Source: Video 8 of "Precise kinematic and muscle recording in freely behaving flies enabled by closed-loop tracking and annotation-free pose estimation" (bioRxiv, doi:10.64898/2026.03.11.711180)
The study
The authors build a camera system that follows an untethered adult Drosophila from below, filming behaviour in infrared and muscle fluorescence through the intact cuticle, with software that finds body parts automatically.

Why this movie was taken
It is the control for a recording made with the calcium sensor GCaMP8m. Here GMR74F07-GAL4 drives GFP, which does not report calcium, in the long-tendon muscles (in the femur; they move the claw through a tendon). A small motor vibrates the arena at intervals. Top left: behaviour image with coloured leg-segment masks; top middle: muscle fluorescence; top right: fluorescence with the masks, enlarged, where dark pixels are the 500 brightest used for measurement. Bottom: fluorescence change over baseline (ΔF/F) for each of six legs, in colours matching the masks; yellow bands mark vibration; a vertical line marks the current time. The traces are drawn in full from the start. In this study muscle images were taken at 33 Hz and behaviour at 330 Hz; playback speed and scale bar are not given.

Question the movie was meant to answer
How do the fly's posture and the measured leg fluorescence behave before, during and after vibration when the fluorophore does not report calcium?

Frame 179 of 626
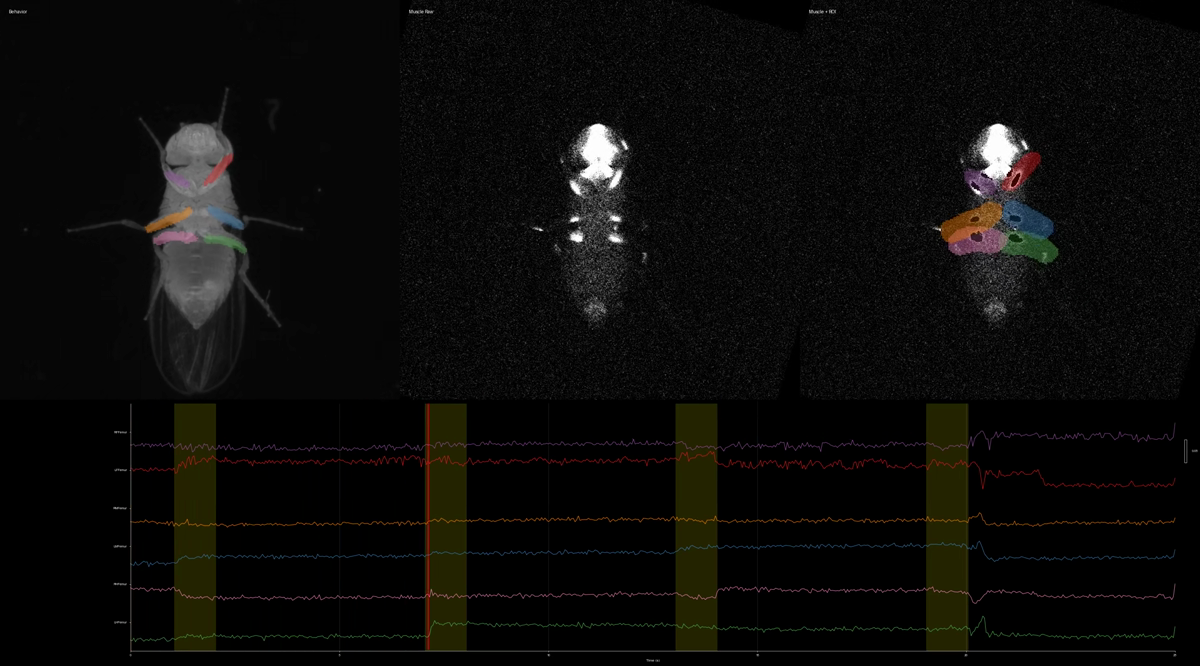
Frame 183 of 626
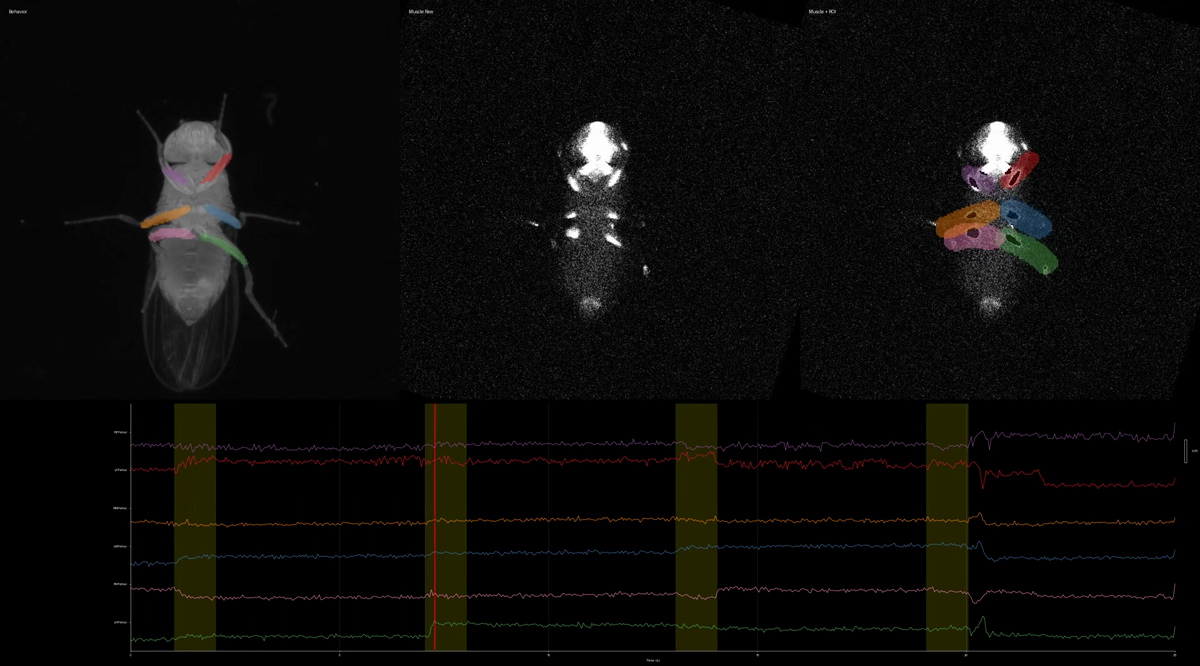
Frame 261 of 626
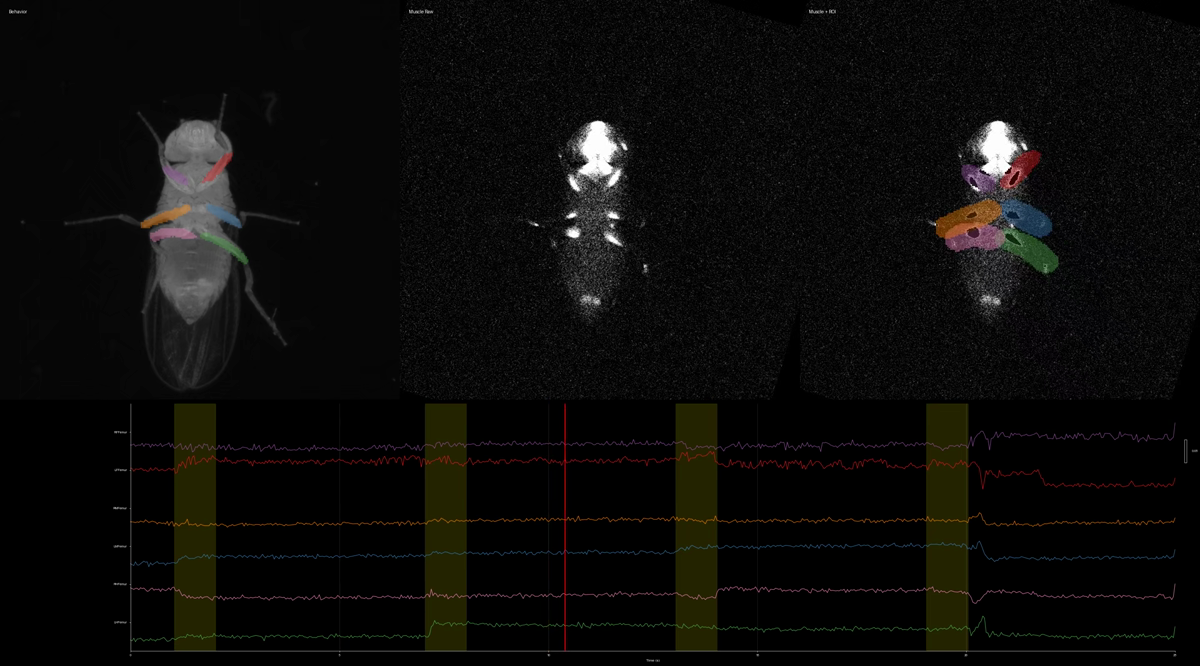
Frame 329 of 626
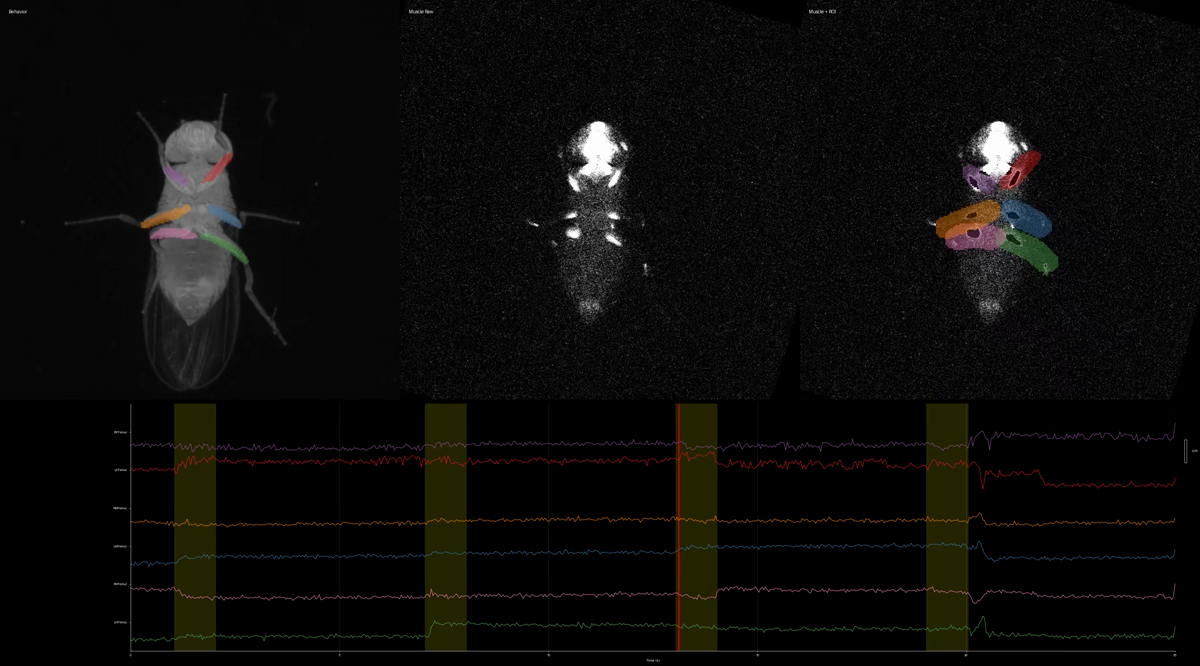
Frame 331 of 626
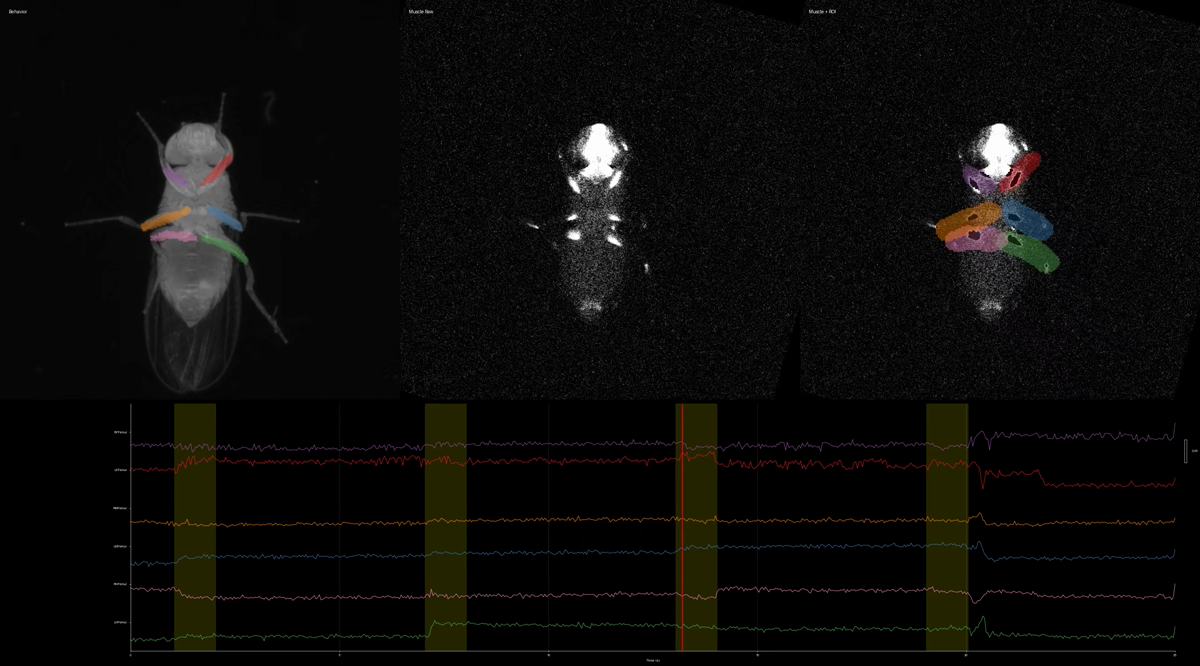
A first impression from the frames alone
Abdominal-tip GFP twice dims and spreads at rest, then recondenses at vibration onset. Seen: the compact paired signal is bright early, dim and diffuse by about frames 161-179, partly recovered at 183 and compact by 197. It dims again by about 286-329, starts recovering at 331 and is compact at 339. The legs hardly move while it dims, and the leg traces do not follow it. Recovery rules out simple bleaching. Inference: the terminal segments, genital or anal muscles, or hindgut slowly relax or move, and vibration triggers contraction or retraction. That would be a response outside the legs, in a fly that otherwise looks still. Alternatives are abdominal pitch as the trunk braces, or coincidence of a slow spontaneous cycle with two onsets.

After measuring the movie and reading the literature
Still fly's tail tip loosens, retracts when shaken
In one fly standing almost still, glowing tissue inside the tail tip three times slid backwards and blurred, and both times that the floor then vibrated on film the tissue moved back within about a sixth of a second, in the same frames as a whole-body adjustment.

Limits first. This is one GFP fly with three dimmings and two recoveries. Randomised vibration, sham trials, a second GFP fly, a side view and dissection of the labelled tip tissue could not be done. Whether the tip responds by itself or follows the body's bracing remains open.

The fly carries a bright bar just inside the abdominal tip, outside every leg mask. Its brightness falls from about 139 to 95 grey levels after frame 143 and recovers from frame 181; it falls again after frame 263 and recovers from frame 331. A third fall, near frame 605, is cut off by the end of the file.

The fall is movement, not fading alone. The dim image is best described as the compact bar displaced 4.7 pixels backwards, blurred and reduced to 82% (R2 0.92-0.94; dimming alone 0.52-0.54). GFP excludes calcium. In dimmings 2 and 3 head, thorax, abdomen, legs and wing moved 0.1 pixel or less; dimming 1 was less clean, with about 1-1.5 pixels of tarsal and wing shift. Thoracic GFP kept its brightness within 1%. Bleaching, focus and registration therefore fail as causes. Infrared images show the external tip protruding by 1.3, 1.25 and 0.55 pixels, but later: half-change comes about 12-14 frames, or 0.5 s, after that of GFP brightness. Internal tissue seems to move first, the visible tip afterwards. In the third episode the two are only weakly correlated.

Both complete episodes end 60-160 ms after a vibration begins. Vibrations 1 and 4 met a compact tip and produced no further condensation (132.7 to 130.3; 139.9 to 134.7). The chance of this timing is 0.0008 if end times are independent, but 0.016 if the two recoveries are slid together; both figures are post hoc. The recoveries fall in the same sampled frames as a hind-leg shift of 15-20 pixels (frame 181) or a body shift of about one pixel (frame 331). Bracing, active or passive, is thus the leading account of recovery; a separate reflex is not shown.

The GCaMP fly shows no comparable state and, during pulses, a brief backward jump, though blur and sensor signal confound it. The paper neither mentions nor plots the tip, and its enlarged GFP panels show it compact before and after the pulse. The nearest paper opened reports stimulus-suppressed abdominal pulsation in immobile grasshoppers; ovipositor extension, larval hindgut cycles and isolated-tract contractions are further relatives. What is new is small: a local terminal-segment shift in a resting adult fly, ending at vibration in 2 of 2 episodes.

Practical point (inference): internal movement can change apparent peak fluorescence by a third without calcium.

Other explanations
1. Whole-abdomen pitch, or camera focus (about 4%) as cause of dimming: would move or blur sternites, wing, thoracic GFP; unchanged in dimmings 2 and 3. As contributor to recovery: not excluded, since the body shifts then; but after the body shift the tip regains its position relative to the abdomen (GFP 72.5-73.2 versus 72.4-72.5 before).
2. Bleaching, scaling, registration, compression (under 2%): change is local, reversible, and accompanied in infrared. Warping is affine and normalisation covers the whole recording.
3. Coincidence of a spontaneous cycle (about 20-25%): two nulls run in a check. Independent end times give 0.0008; sliding both recoveries together, keeping their spacing, gives 7/430 = 0.016. The second is fairer because the two recoveries (150 frames apart) could share a rhythm near the stimulus period. Both are post hoc. Against a fixed rhythm: dimmings start about 4.7, 3.5 and 5.1 s after vibrations 1, 2 and 4, and none in the 6 s after vibration 3.
4. Passive or linked consequence of bracing (about 50%): same sampled frames. Not excluded; the leading account of recovery.
5. Interrupted defecation or other hindgut movement: not excluded; no drop seen in the tip frames viewed.
6. Calcium change: excluded by GFP.

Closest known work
All opened papers were read at keyword passages, not in full.
NEAREST: PMC3828768 (opened): grasshopper in tonic immobility; visual or sound stimuli suppress abdominal ventilatory pulsation and evoke startle. Same: a stimulus alters abdominal motor activity in a still insect. Differs: pumping of segments 1-4, other species, other stimuli. Left as new: local terminal-segment shift in a resting adult Drosophila, ending at vibration in 2 of 2 episodes of one fly.
PMC4425497 (opened): Drosophila ovipositor extension in rejection/oviposition; no extrusion without dTrpA1 activation even in mated females in that assay. Same region and direction; differs in size and context; sex here unknown.
PMC4244571 (opened): larval hindgut and anal sphincter contract in a 38 s cycle, seen with GFP. Same idea (GFP shape shows contraction); differs: larva, no vibration; it says adult defecation lacks a robust rhythm.
PMC1526757 (opened): spontaneous contractions of isolated female tract; ex vivo, no stimulus.
PMC9116418 (opened): female terminalia atlas with candidate muscles; anatomy only.
PMC3502867, PMC8445324 (not opened, search openings): females become immobile on substrate vibration.

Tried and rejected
Wrong crop in a check, replaced by a check. Rigid abdomen registration failed after f351 (angle jumps to -12 degrees); only earlier frames are used. First Video 7 ROI lay below the knob; replaced in a check. A check crashed; rerun as a check. In raw image coordinates the infrared tip did not retract at vibration 3 (316.7 at f329, 318.5 at f331, 317.4 at f335) because the body shifted; aligned to the abdomen it did (89.3 to 88.3). Sideways spread does not change, so 'spreading' is along the body axis. Dropped from the first version: the claim that the external tip follows fluorescence closely (it lags about 0.5 s), and the chance figure of 0.0007 as sole null. Rejected: bleaching, focus, registration error, pure intensity change, fixed-period rhythm.

